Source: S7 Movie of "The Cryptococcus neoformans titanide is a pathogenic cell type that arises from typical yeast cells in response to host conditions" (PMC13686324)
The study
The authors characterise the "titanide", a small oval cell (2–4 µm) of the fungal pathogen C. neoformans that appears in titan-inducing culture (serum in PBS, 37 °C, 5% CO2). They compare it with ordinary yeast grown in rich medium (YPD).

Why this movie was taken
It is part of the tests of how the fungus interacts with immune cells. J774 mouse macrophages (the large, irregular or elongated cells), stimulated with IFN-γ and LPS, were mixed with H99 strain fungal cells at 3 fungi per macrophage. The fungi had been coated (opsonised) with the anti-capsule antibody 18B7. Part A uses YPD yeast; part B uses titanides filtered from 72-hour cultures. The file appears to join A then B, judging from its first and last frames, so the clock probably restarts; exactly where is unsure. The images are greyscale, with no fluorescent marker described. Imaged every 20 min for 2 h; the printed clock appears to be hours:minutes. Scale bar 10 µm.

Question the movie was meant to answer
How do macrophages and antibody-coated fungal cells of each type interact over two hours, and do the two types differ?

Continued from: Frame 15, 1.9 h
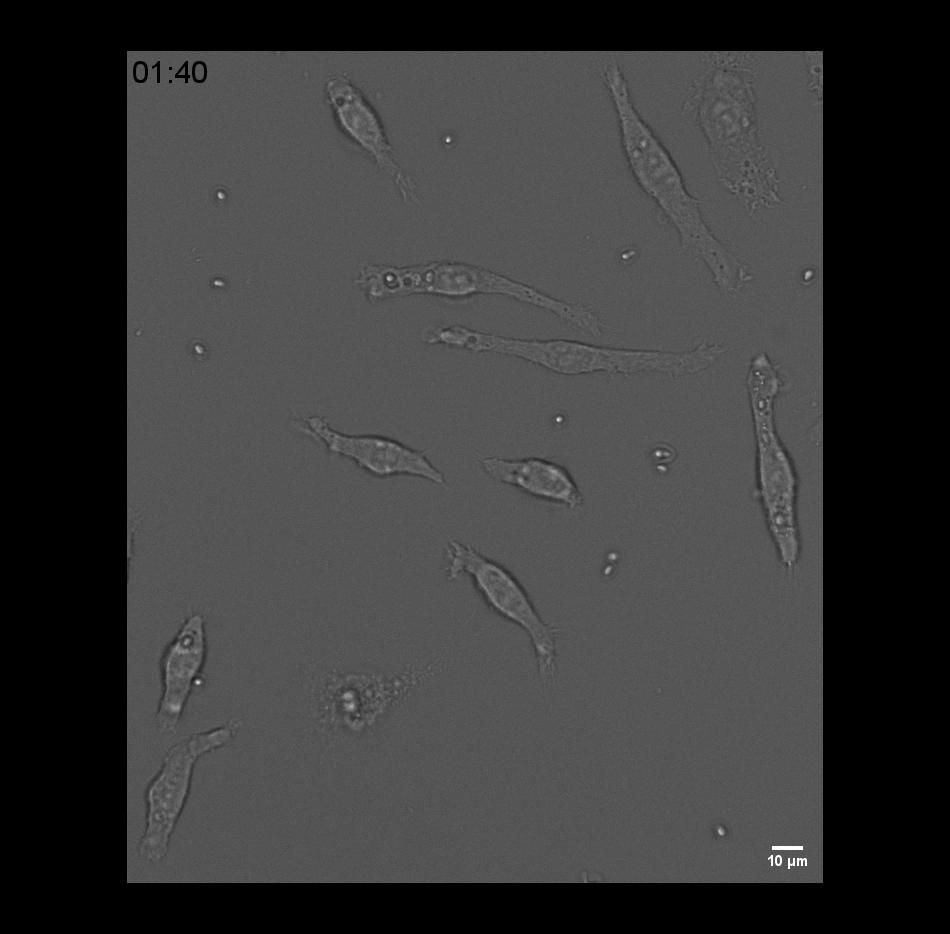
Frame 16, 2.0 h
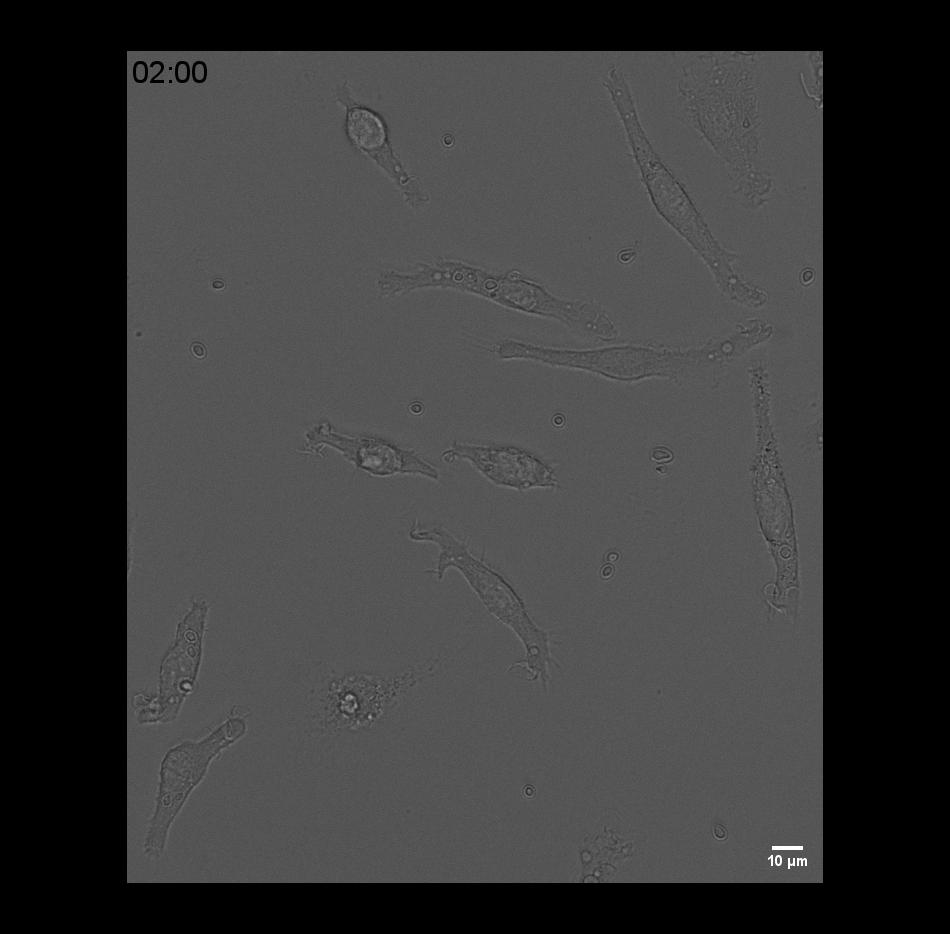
By two hours the macrophages are still moving and reversing polarity, and most carry few recognisable titanides, whereas several YPD-fed cells held clumps. At least ten titanides remain free, including the pair the lower central macrophage again moved away from. Fewer encounters could explain this, so it is not evidence that titanides resist engulfment.

The firmest candidates for uptake are bodies that stay with a moving macrophage, such as the rightmost cell's round body and the ovals beside the upper-right cell's nucleus. In the upper central cell, two round bodies, one of them newly seen at its front at 01:40, shifted with the nucleus by roughly 20 µm, so the cell body carried its cargo rather than moving phagosomes individually. At the lower left, a titanide from a macrophage's flank now lies within its outline near two oval bodies. It looks bright while free titanides in this focus look dark, so it probably sits at another height, on top of the cell, bound but not yet engulfed. The upper central cell's neighbour advanced the opposite way from its earlier ruffling, trailing retraction fibres, with clear bodies behind the front that are probably macropinosomes.

A titanide far from any macrophage also vanished, so disappearance alone is weaker evidence of capture than I suggested. No titanide visibly lyses or is expelled.

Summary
Primed J774 macrophages find antibody-coated fungi by extending and ruffling. From other work, Fcγ receptors bind the 18B7 coat and actin closes a phagosome around the fungus.

In the YPD section, about 40 yeast faced seven macrophages. Two macrophages appeared to hold yeast at 00:00, and nearly all did by 00:20. By 01:00, long protrusions had captured clustered yeast, including those in the branched cell's arm. That cargo reached the cell body by 01:40 at about 1 µm/min while the arm kept its length, which fits phagosome transport; IgG-coated particles of 2–3 µm move inward in J774 cells at about 1–2 µm/min, with dynein important for large ones (PMC5719076). Uptake slowed by 02:00 as nearby prey ran out, while distant free yeast had kept budding.

In the titanide section, only two or three fungi were in view at 00:00 beside about a dozen macrophages. Small ovals appeared gradually and many then held position, which fits slow settling. Macrophages crawled and repeatedly reversed polarity, and probably engulfed some titanides. The best evidence is a stationary titanide replaced by a refractile body behind the upper central cell's advancing front at 01:40, and bodies beside the nuclei of the rightmost and upper-right cells that persisted to 02:00. At least ten titanides stayed free. One macrophage beaded, shrank and lost contrast. No fungus visibly lysed or was expelled in either section.

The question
The movie answers partly. Opsonised YPD yeast are engulfed quickly and often in clumps: compare 00:00 with 01:00 in the first section, where several macrophages come to hold five or more. Titanides are probably engulfed too, but the macrophages show fewer, usually one to three candidate bodies, and many titanides remain free at 02:00.

This apparent difference cannot be assigned to recognition. At 00:00 the yeast section had more than ten times as many fungi per macrophage in view, despite the same intended ratio, and YPD yeast multiplied and clumped. The paper's companion movie without antibody (S6) helps: YPD yeast crowd against macrophages for hours with little uptake, so the rapid engulfment here depends on the 18B7 coat. Its titanide section also shows few comparable bodies in the macrophages, which supports reading those here as titanides. Even so, there is one field per type and no inside/outside stain. Killing cannot be judged.

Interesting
1. Free YPD yeast enlarge buds within an hour (00:20 to 01:00), whereas stationary titanides, including the pair near the lower central macrophage, change little from 01:00 to 02:00. Titanides may be slower to resume division. Confidence is low to moderate because focus changed. Fungi could be imaged alone in the same medium, with a cell-wall pulse label to score new buds.

2. Macrophages in the titanide section often switch their leading end, even away from titanides nearby. Search may be largely random, with capture depending on contact. I am fairly sure of the reversals, less of the cause. Tracking cells with and without fungi, at shorter intervals, would test for directional bias.

3. The beaded macrophage probably died without any clearly visible fungus inside. IFN-γ/LPS activation, handling or light damage, or an undetected titanide could be responsible. Confidence in death is moderate and in any cause low. A viability dye, labelled fungi and fungus-free controls would separate these.

